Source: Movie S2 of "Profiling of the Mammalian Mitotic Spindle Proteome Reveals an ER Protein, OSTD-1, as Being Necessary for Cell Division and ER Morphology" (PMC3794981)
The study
The authors took proteins found in isolated hamster (CHO) cell mitotic spindles, depleted their C. elegans orthologs by feeding RNAi, and examined the embryos. One gene, ostd-1, was then filmed in detail. It is the ortholog of RPN2/ribophorin II, a trans-membrane endoplasmic reticulum protein of the OST complex, which acts in N-linked glycosylation.

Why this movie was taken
It shows an early C. elegans embryo from a mother fed ostd-1 RNAi bacteria for 48 h; a control embryo of the same strain is in Movie S1. GFP-PH(PLC1delta1) (green) marks the plasma membrane and mCherry-HIS-58 (red), a labelled histone, marks chromatin. Single panel, cropped, showing one embryo dissected in Shelton's Growth Media and mounted on an agar pad. Spinning disk confocal; the methods give one image every 10 s for all movies. The file has 226 frames. No clock or scale bar is visible in the first and last frames.

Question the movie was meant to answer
What do the plasma membrane and the chromatin do over time in an early embryo depleted of OSTD-1?

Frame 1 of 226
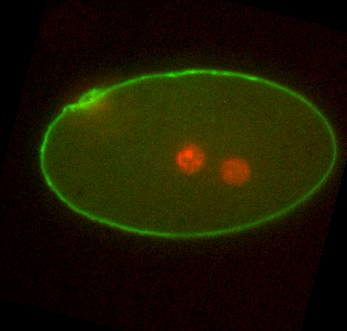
The subject is a one-cell *C. elegans* embryo, the zygote, before its first mitosis. It carries two pronuclei, one from the oocyte and one from sperm, which microtubules and dynein normally bring together. The joined pronuclei then centre and rotate, and the spindle forms and shifts toward the posterior. An actomyosin ring draws the plasma membrane inward to make a larger anterior and a smaller posterior cell. GFP-PH binds PI(4,5)P2 and reports the membrane; mCherry-histone reports chromatin. OSTD-1 belongs to the ER complex that adds N-linked glycans to secretory and membrane proteins, so its depletion could affect the surface, the eggshell or, less directly, division. The movie tests whether membrane behaviour and chromosome segregation still proceed.

The two pronuclei are now close but still separate, with histone filling each round nucleus, so they are in late migration, before mitotic entry. One has clumped, bright chromatin, suggesting condensation is under way, while the other looks more diffuse, perhaps because of the focal plane. The folded, membrane-rich body at one end is probably a polar body, marking the likely anterior; the nearer pronucleus would then be maternal. The membrane is otherwise smooth, with no pseudocleavage furrow or strong ruffling at this moment. One frame cannot show whether these were absent earlier.

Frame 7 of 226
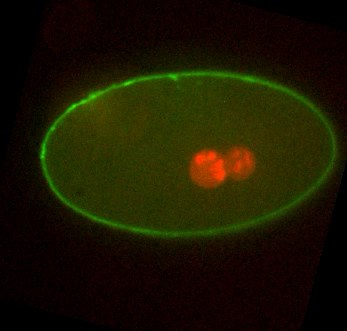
The pronuclei meet during this minute, in the posterior half of the zygote. The presumed maternal one does most of the travelling, as expected if dynein carries it along microtubules from the sperm centrosomes, which this strain does not label. Pronuclear migration therefore completes despite OSTD-1 depletion, though the joined pair has not yet centred.

Histone now forms coarse clumps in both pronuclei, so both genomes are condensing in prophase. The paternal chromatin's earlier diffuse look was probably a matter of focus. The pronuclei enlarge and the polar body fades abruptly in the same 10 s, which fits a shift of focal plane better than sudden swelling or loss.

The plasma membrane folds inward at one place near mid-embryo. The fold deepens over several frames, then shortens, with a faint PH-positive spot beneath it. This is probably a local cortical contraction, perhaps a weak pseudocleavage ingression, although no matching fold forms on the opposite side. The spot could be internalised membrane or the fold's tip.

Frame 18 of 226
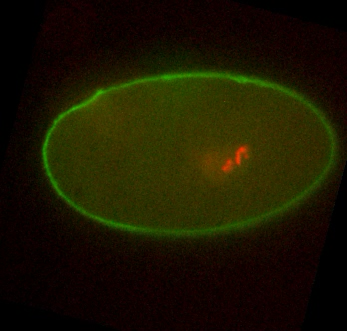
The zygote enters mitosis. Both nuclear envelopes become permeable within about 110 s, and free histone, which had filled the nucleoplasm, drains into the cytoplasm. The presumed paternal pronucleus loses it first; the maternal one still holds a haze when its partner is nearly empty, then fades too. The condensed chromosomes of both genomes now form an uneven chain across the former boundary, consistent with prometaphase, when spindle microtubules capture and gather them. The unlabelled spindle is inferred. Part of the abrupt loss of maternal clumps could be a focal shift.

The pair breaks down without centring: the chromosomes remain at about 60-65% of the way toward the presumed posterior. Wild-type zygotes, including this study's control embryo, centre and rotate the pair first. The chain runs obliquely near the long axis, so the spindle may be forming crosswise, perhaps because centrosome rotation failed or is late.

The mid-embryo membrane fold and the last of the polar body's signal vanish in the same 10 s, leaving only a PH haze beneath the cortex. A change of focal plane explains this better than regression of the fold, so it says nothing about pseudocleavage. No cleavage furrow is present.

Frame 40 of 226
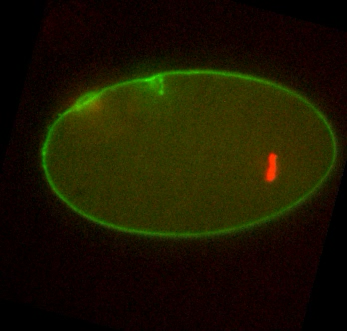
The chromosomes congress into a compact metaphase plate, so microtubule capture and chromosome alignment still work despite OSTD-1 depletion. About 40 s in, separate chromosomes are visible, one trailing on the maternal side; over the next two minutes they gather into an oblique bar. In roughly the last minute this bar turns crosswise to the embryo's long axis. The unlabelled spindle has therefore probably swung onto that axis, which makes the crosswise orientation I suggested earlier temporary.

The plate also moves from about two-thirds to nearly four-fifths of the way toward the posterior, mostly during that turn. In wild type, cortical dynein pulls a centred spindle only modestly posterior; here similar pulling probably acts on one that never centred. Sister chromatids have not separated and no cleavage furrow has formed.

The membrane fold and the polar body, with faint histone beside it, return to focus together at the end. The fold has therefore persisted in the anterior half, where a PH haze had remained throughout.

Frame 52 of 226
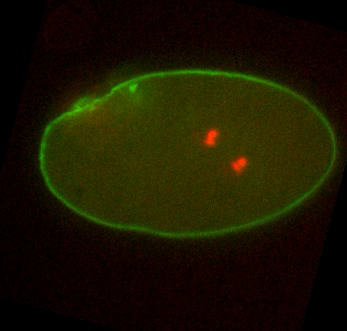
The zygote enters anaphase, so its chromosomes can segregate into two sister sets despite OSTD-1 depletion. Within 20 s the plate splits into parallel bars, which move apart to about one-eighth of embryo length by 120 s. They initially separate along the long axis, supporting the spindle swing inferred earlier, but the spindle then turns nearly crosswise before ending oblique. One set blurs and sharpens again, so the spindle probably also tilts in depth.

The whole spindle also drifts back from nearly four-fifths to under two-thirds of the way toward the posterior. This weakens my earlier idea of a simple posterior pull; unequal, changing cortical pulls on astral microtubules, or cytoplasmic flow, could explain both movements.

The plasma membrane's fold shortens and shifts anteriorly, leaving a PH-positive spot beneath it. The nearby surface flattens, and a slight dip forms opposite, suggesting renewed cortical contraction. Both lie anterior to the chromosomes, and no furrow yet cuts between them.

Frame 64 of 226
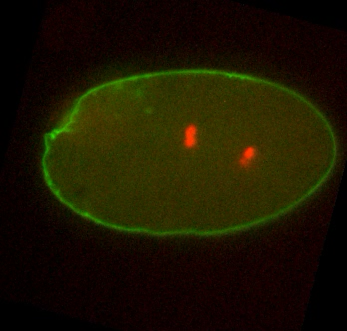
The zygote extends its anaphase spindle: the sister chromosome sets move from about one-eighth to one-fifth of embryo length apart over 120 s, with most of the gain in the first 60 s. This probably reflects cortical dynein pulling on astral microtubules and midzone sliding. Their axis swings from about 45° back to about 20° from the long axis. The posterior set soon stalls near 70% of embryo length while the anterior set keeps advancing to the middle. Both remain compact, so telophase decondensation has not begun.

The anterior membrane ruffles, and the patch beside the presumed polar body moves toward the anterior tip as its indentation sharpens into a notch. This suggests anterior-directed cortical flow and contraction. The old mid-embryo fold is gone, and small PH-positive puncta lie deeper in the cytoplasm, possibly internalised membrane.

No furrow cuts between the chromosome sets nearly 4 min after anaphase onset, whereas this study's control embryo indents on both sides about 1.5 min after its own. Cytokinesis is therefore late, and may be impaired; a shallow flattening near mid-embryo is too slight to call a furrow.

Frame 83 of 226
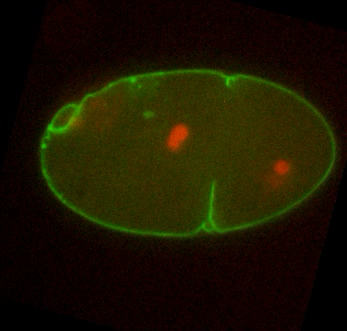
The zygote begins cytokinesis, late, about 4.5 min after anaphase onset; the control embryo starts at about 1.5 min. One side indents near mid-embryo within the first 30 s and the opposite side wrinkles soon after, farther posterior. The first then ingresses steadily to nearly one-third of embryo width, its two membranes pressed into a single line, while its position slides posteriorly to almost 60% of embryo length; the opposite furrow stays shallow. Wild-type zygotes, including the control, also close asymmetrically, so the lopsidedness alone is not a defect. Anillin normally biases the actomyosin ring this way (PMC12013513).

The sister sets separate from one-fifth to over one-third of embryo length. The posterior set, no longer stalled, does most of the travelling, as expected from stronger posterior cortical pulling. Both sets swell and round, consistent with telophase decondensation. Each has two lobes, possibly maternal and paternal genomes re-forming nuclei separately.

At the anterior, the notch gives way to a PH-lined oval with faint histone at its edge, probably the polar body coming back into focus.

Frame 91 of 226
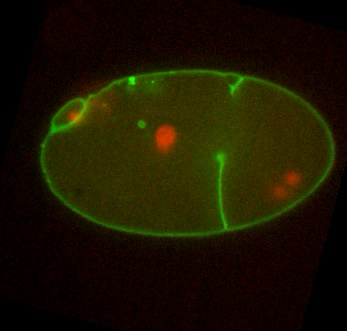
The zygote keeps closing its cytokinetic furrow, almost entirely from one side. The deep furrow advances steadily from nearly one-third to about 45% of embryo width in 80 s, while the opposite one stays near one-tenth. GFP-PH now marks a small bulb at the leading tip, with a haze between the two tips, probably furrow membrane passing just above or below the focal plane. The ring is still open, so the daughters share cytoplasm.

The sister chromatin sets move further apart, to over two-fifths of embryo length. The anterior set becomes a larger, rounder mass, supporting decondensation and nuclear re-formation. The posterior set fades out of focus, then returns near the lateral cortex as two separate round bodies. This strengthens the idea that two nuclei are forming there, perhaps one per parental genome; unequal segregation or lobes joined out of plane remain possible.

The presumed polar body regains its histone spot in the same focal change, supporting that identification.

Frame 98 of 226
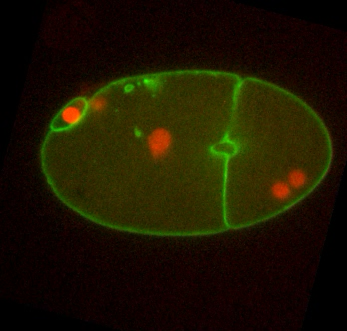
The zygote appears to complete its cytokinetic partition: within 70 s GFP-PH marks a nearly continuous boundary where the ring was open. The deep furrow barely advances, while membrane from the shallow side fills in progressively to meet it near mid-width. The last stretch stays faint, perhaps tilted through the focal plane, so full closure and abscission are unproven. The boundary lies about 65% along the embryo, leaving the anterior daughter larger, as in wild type but probably more unequally.

The furrow's tip bulb opens within 20-30 s into a PH-lined pocket that then widens. The two daughters' membranes have probably separated around trapped extracellular fluid, though an enclosed cytoplasmic bridge could look similar.

The posterior chromatin sharpens with a focus shift and remains two similar round bodies, strengthening the paired-nuclei reading. The anterior mass stays single, with a small lobe. Beside the presumed polar body's bright histone, a second, fainter histone body persists, possibly the other polar body.

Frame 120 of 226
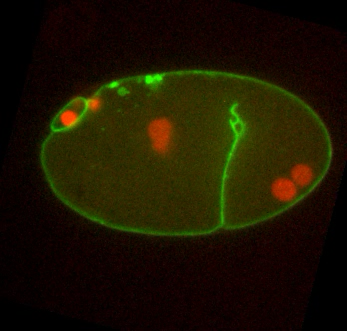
The zygote's partition comes apart on one side, so my reading of a near-complete cytokinesis was premature. The membrane from the shallow furrow fades from near the lateral cortex first, a gap opens within about 110 s, and by the end the notch there has smoothed out. The deep furrow stays anchored opposite, but its sheet now ends freely about four-fifths of the way across, leaving the daughters' cytoplasm joined in this plane. Regression is likelier than tilt alone, since the cortical notch also disappears. Probably the ring never sealed and stabilised; how OSTD-1 loss causes this is unclear.

The wide pocket collapses into a shrinking flap and a small loop, so it was probably folded furrow-tip membrane rather than a lasting fluid space.

The nuclei grow steadily, as expected from nuclear import and decondensation. Both posterior nuclei enlarge, and the anterior lobe swells, making paired nuclei likely there too. PH-rich membrane also accumulates at the anterior-lateral cortex, perhaps as folds or internalised membrane.

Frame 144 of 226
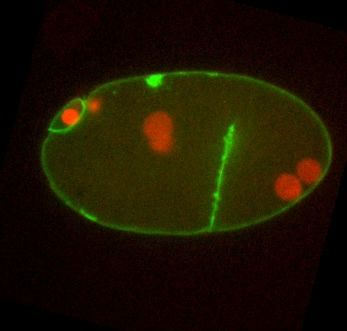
The embryo keeps undoing its partition, so the regression I described is slow and continuing. Over about 240 s the furrow sheet's free end withdraws fairly steadily, from about four-fifths to just over two-thirds of embryo width, and no furrow re-forms opposite. Its tip loop closes into a thick PH-rich fold, then the whole sheet turns rough and beaded. The membrane is probably losing tension and bunching as it shortens, with vesiculation also possible. The sheet's base slides slightly anteriorly and its cortical notch flattens late, so this anchor may be weakening too.

The nuclear cycle continues meanwhile. All the nuclei enlarge and stay evenly filled with histone, fitting interphase import, and the anterior mass now shows two clear lobes, strengthening the paired-nuclei reading. About 17 min after anaphase onset none is visibly condensing. In the control embryo the anterior daughter condenses at about 9 min, breaks its nuclear envelope down at about 12.5 min and is in anaphase by about 15 min, so the cycle here is clearly delayed.

The anterior cortical PH patches gather into one compact cluster, probably coalescing folds or internalised membrane.

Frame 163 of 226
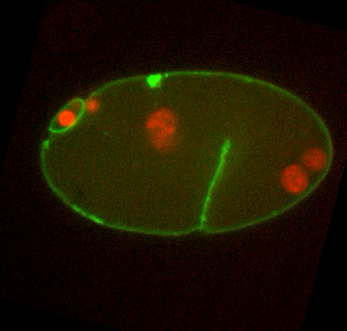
The embryo starts condensing its chromosomes for a second mitosis although the first division is still coming undone, so the nuclear cycle continues without completed cytokinesis. Histone was nearly even at first; over 190 s it becomes mottled, then coarsely clumped in both the anterior nuclear mass and the posterior nuclei, consistent with prophase about 20 min after anaphase onset, roughly twice as long as the control's anterior daughter takes. In the control the anterior cell leads by nearly 3 min at envelope breakdown; here any lead in condensing is slight, perhaps because shared cytoplasm carries the same mitotic kinases to all the nuclei. The posterior pair also shifts toward the posterior tip, one nucleus dimming, probably as it leaves focus.

The furrow sheet withdraws further, from about two-thirds to under three-fifths of embryo width. It loses its beads and becomes smoother and bowed, so excess membrane has probably been absorbed or redistributed. Its base slides anteriorly again, but a small cortical notch re-forms there, weakening my idea that this anchor is failing. A new PH patch beside the polar body may be a local fold.

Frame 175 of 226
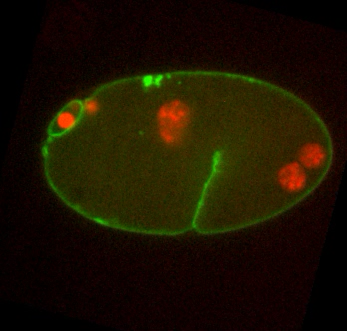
The embryo moves deeper into its second prophase with its nuclei still intact. Histone resolves into sharper, thicker clumps in the anterior mass and both posterior nuclei, at a similar stage on both sides, as expected if they share mitotic kinases through common cytoplasm. Haze still fills the round outlines, so envelope breakdown has not begun about 22 min after anaphase onset. The outer posterior nucleus fades and returns, which confirms that its dimming was focal. The anterior mass drifts steadily toward mid-embryo, perhaps carried by centrosomal microtubules or cytoplasmic flow.

The furrow sheet keeps retracting, to about half of embryo width, and its tip kinks and roughens again, so the smoothing I took as absorption of excess membrane was temporary. Its base slides anteriorly while the notch there sharpens, suggesting a persistent, contractile anchor.

Late in the interval, the anterior-lateral PH cluster splits into smaller bodies, with puncta in the cytoplasm below. This fits internalised membrane breaking up, though unfolding folds could look similar.

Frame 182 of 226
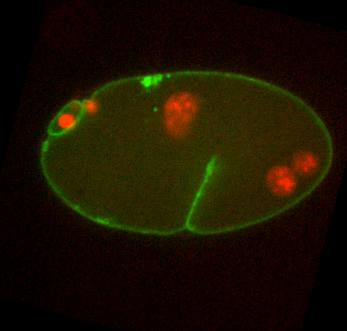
The embryo is still in its second prophase, nearly 24 min after anaphase onset. Histone clumps gather toward one side of the posterior inner nucleus and the lateral part of the anterior mass, but haze still fills the nuclear outlines, so envelope breakdown is not evident. The other anterior lobe blurs, probably by leaving focus.

The nuclei now move toward each other. The posterior pair reverses its earlier drift and heads anteriorly, mostly after the first 20 s, while the anterior mass continues toward mid-embryo and the adjacent lateral cortex. Centrosomal microtubules pulling on the cytoplasm or cortex could do this; with the partition open, shared flow is also possible.

The furrow sheet shortens slightly, to just over two-fifths of embryo width. Its base slides anteriorly faster than its tip, so it leans more, and its kink straightens. The lateral PH bodies regroup, weakening my breakup reading; nearby puncta change position, fitting mobile internalised membrane.

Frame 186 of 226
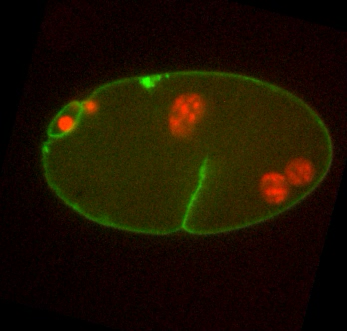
The embryo is still in its second prophase, just over 24 min after anaphase onset, with condensation advancing inside intact nuclei. The anterior mass resolves into several discrete histone clumps, while the inner posterior nucleus's one-sided clump opens into bars. The clumps' one-sidedness was therefore temporary or set by the focal plane. The outer nucleus sharpens into threads. Haze still fills every outline, so spindle microtubules have probably not yet reached the chromosomes.

The contents now drift in a pattern resembling circulation: the anterior mass moves posteriorly along one lateral side, while the posterior pair moves toward the opposite side and anteriorly, alongside the furrow sheet. This favours flow through the shared cytoplasm as part of the cause of the nuclear approach, though centrosomal pulling could still contribute.

The sheet's free end shifts anteriorly slightly more than its base, reversing the growing lean, and its height barely changes, so retraction has nearly paused. The PH puncta fade within about 30 s, probably leaving focus.

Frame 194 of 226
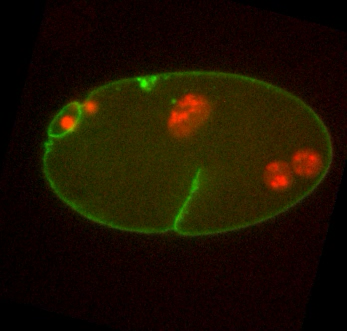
The embryo remains in its second prophase about 25 min after anaphase onset, with condensation still progressing inside intact nuclei. In the anterior mass, separate histone clumps merge into a jagged oblique chain. In the inner posterior nucleus, the bars become compact clumps, brightest on the side facing the nearby lateral cortex. Haze still fills all the outlines, so nuclear envelope breakdown is not evident.

The nuclei stop approaching each other. The anterior mass turns and broadens almost in place, while the posterior pair hesitates for about 50 s, then moves toward the posterior tip and away from the lateral cortex. This weakens my circulation idea; changing pulls by centrosomal microtubules, unlabelled here, could explain the reversal and turning, though a change in flow cannot be excluded.

The furrow sheet resumes its retraction, so the pause was brief: it now spans just under two-fifths of embryo width. Base and tip slide anteriorly together, suggesting that the cortex carries the whole sheet. A PH-positive punctum appears beside the anterior mass, possibly internalised membrane.

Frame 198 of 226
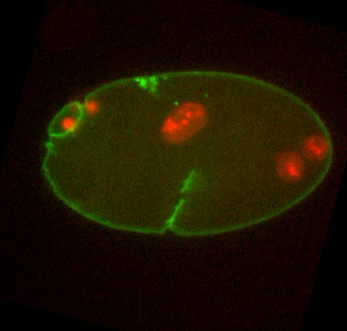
The embryo stays in its second prophase, nearly 26 min after anaphase onset, and its nuclei now draw apart. The posterior pair lurches toward the posterior tip, mostly within about 10 s, then stalls with the outer nucleus against the cortex; the anterior mass drifts slightly anteriorly later. Such a brief, directed step fits a cortical or centrosomal microtubule pull better than slow shared flow, though neither is labelled. In the inner posterior nucleus, histone clumps merge into a wedge and then one compact spot, while the anterior chain separates into dots. Haze dims in the posterior pair but still fills round outlines, so I would suspect a focus change before envelope breakdown.

The furrow sheet hardly shortens, but its PH signal splits near mid-height within about 20 s and the outer part sits offset and blurred. The membrane may be fragmenting, or a fold may be leaving the focal plane. Its base again slides anteriorly and its notch sharpens, supporting a contractile anchor. The PH punctum beside the anterior mass persists and a second appears nearby, consistent with internalised membrane.

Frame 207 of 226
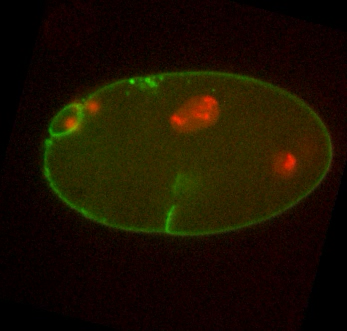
The embryo is still in its second prophase about 27 min after anaphase onset, an apparently slow one, and its chromosomes are shortening into distinct bodies. In the anterior mass, small histone dots become thick, separate rods, while a sharply bounded haze shows the envelope still holds free histone. In the posterior pair, the outer nucleus fades within 30 s and the inner one's haze dims and narrows around a compact, off-centre cluster. Envelope leakage there is possible, but that haze does not keep falling and the polar body's histone dims too, so a focal change is likelier.

The anterior mass drifts posteriorly and toward the nearby lateral cortex; a PH-positive punctum moves the same way, suggesting shared cytoplasmic movement.

The furrow sheet's outer part blurs to a haze, fitting membrane leaving focus better than fragmentation. Its attached stub shortens slightly, its base almost stops sliding and its notch flattens, weakening my contractile-anchor reading. The lateral PH cluster loosens into smaller bodies against the cortex.

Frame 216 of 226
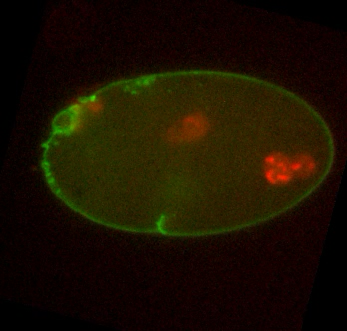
The embryo is still in its second prophase, nearly 29 min after anaphase onset, and the posterior envelopes still hold free histone. In the inner posterior nucleus, haze fills a full round outline again within 30 s, supporting a focal change over leakage. Its cluster gives way to nearly even haze, then to bars and spots, many near the rim. Condensed chromosomes probably lie against the envelope, so different planes show different patterns; this need not mean decondensation. The outer nucleus also returns. The anterior mass loses its distinct rods and dims, likely by tilting or leaving focus, as it moves back from the lateral cortex toward the embryo's midline.

The furrow's sharp stub shortens from about one-sixth to one-ninth of embryo width and hooks at its tip. The PH haze beyond it fades without moving toward the base, and does so together with the polar body's histone and the anterior mass. Sheet membrane leaving the focal plane therefore explains most of this better than further regression, whose pace can no longer be read from this section. Its base resumes a slow anterior slide.

The anterior membrane becomes progressively beaded and ruffled, suggesting renewed cortical contraction or gathering of membrane there. The polar body's abrupt shrinkage is probably focal.

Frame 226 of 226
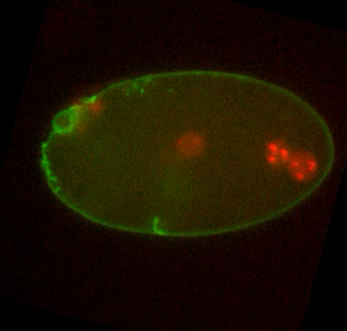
The embryo ends the movie still in its second prophase, about 30 min after anaphase onset, with its posterior nuclei visibly intact in one shared cytoplasm; the control's anterior daughter had divided by half that time. In the posterior pair, histone resolves into a few compact spots per nucleus, many near the rim, while haze still fills both outlines. The pair turns steadily until oblique: the inner nucleus moves toward the opposite lateral side and shows a smaller cross-section, while the outer one brightens, so the pair probably also tilts in depth. The anterior mass reaches the midline as a single, dim, nearly even disc. Its flickering brightness and missing second lobe suggest changing focal sections, not decondensation, so its stage cannot be read here.

The sharp furrow stub stays near one-tenth of embryo width and its base keeps sliding anteriorly. A faint, steady PH haze lies beyond it, so more of the sheet probably persists outside this plane. The anterior-lateral PH cluster thins into puncta, and the anterior membrane stays ruffled.

In this OSTD-1-depleted embryo, chromosomes separated and the nuclear cycle continued, but the furrow regressed. Completing or stabilising cytokinesis is the plainest failure, alongside failed centring, paired nuclei and a delayed second mitosis; the route from glycosylation remains unknown.

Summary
The zygote unites two parental genomes, segregates them on a spindle and divides with an actomyosin ring. GFP-PH reports its membrane and histone its chromatin. In this OSTD-1-depleted embryo, the pronuclei meet in the posterior half by 1 min (frame 7), and their envelopes open by about 3 min without the pair centring. The chromosomes align by 6.5 min, then separate from about 6.7 min while the spindle, inferred from chromosome position, swings and drifts. Furrowing starts at about 11 min, some 4.5 min after anaphase onset against 1.5 min in the control embryo, and ingresses mainly from one side. A nearly continuous partition appears by about 16 min, but by 20 min one side has opened. The remaining sheet then retracts to about two-fifths of embryo width by 32 min; afterwards it partly leaves focus, so the short stub seen at the end is not its full extent. The nuclei meanwhile regrow as apparent pairs, begin condensing again by about 27 min (20 min after anaphase onset, against about 9 in the control's anterior daughter), and at least the posterior pair is still in prophase at the end. Chromosome segregation and nuclear cycling therefore continue, slowly, without stable cytokinesis. Probably the ring never sealed, or the new membrane was not stabilised.

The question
The plasma membrane forms a late, lopsided furrow that nearly partitions the embryo (frames 67–98), then regresses (frames 105–194), leaving the nuclei in shared cytoplasm. The chromatin condenses, aligns, separates into two sets and forms nuclei again (frames 7–98), then enters a second prophase (frames 163–226). For this embryo the movie answers clearly what the membrane and chromatin do broadly. The control embryo instead centres its pronuclei, closes its furrow within 4 min of anaphase onset, keeps one nucleus per cell and reaches four cells. It also sits inside its shell with space at both poles, whereas here the membrane nearly fills the shell. The movie answers only partly whether closure was ever complete, whether segregation was accurate, how far the furrow finally regressed and how the second mitosis ends, because focus shifts and the movie stops first. One treated embryo against one control cannot show how regularly the defects follow OSTD-1 loss or explain the mechanism; the other depleted embryo with these markers kept its partition to the end of its movie.

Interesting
1. Each pole apparently forms two nuclei (posterior pair clear in frames 91–226; anterior lobes in frame 144). In other work, parental genomes that stay separated by persisting pronuclear envelopes give two nuclei per cell (PMC7544505). Here the same could follow from ER or envelope defects. Pairing is fairly certain posteriorly and likely anteriorly; parental origin is a guess. Test with paternally labelled histone and lamin or ER markers.

2. The pronuclei never centre, and the chromosome plate swings and drifts before and during anaphase (frames 18–64). This could reflect faulty centrosome positioning, polarity or cortical pulling. Cortical pulling also helps unite the parental genomes elsewhere (PMC8956289), so one force defect might link this with the paired nuclei. The movements are clear; the cause is a guess. Test with tubulin and PAR-2 markers, and GPR-1/2 co-depletion.

3. The furrow's base slides anteriorly, from about 62% to 41% of embryo length (frames 98–226), as the sheet retracts and the anterior membrane ruffles. Persistent anterior-directed cortical flow may carry the failed furrow. I am confident of the sliding, moderately of flow. Test by tracking labelled myosin II (NMY-2) in three dimensions, and by acutely inactivating it after ingression.

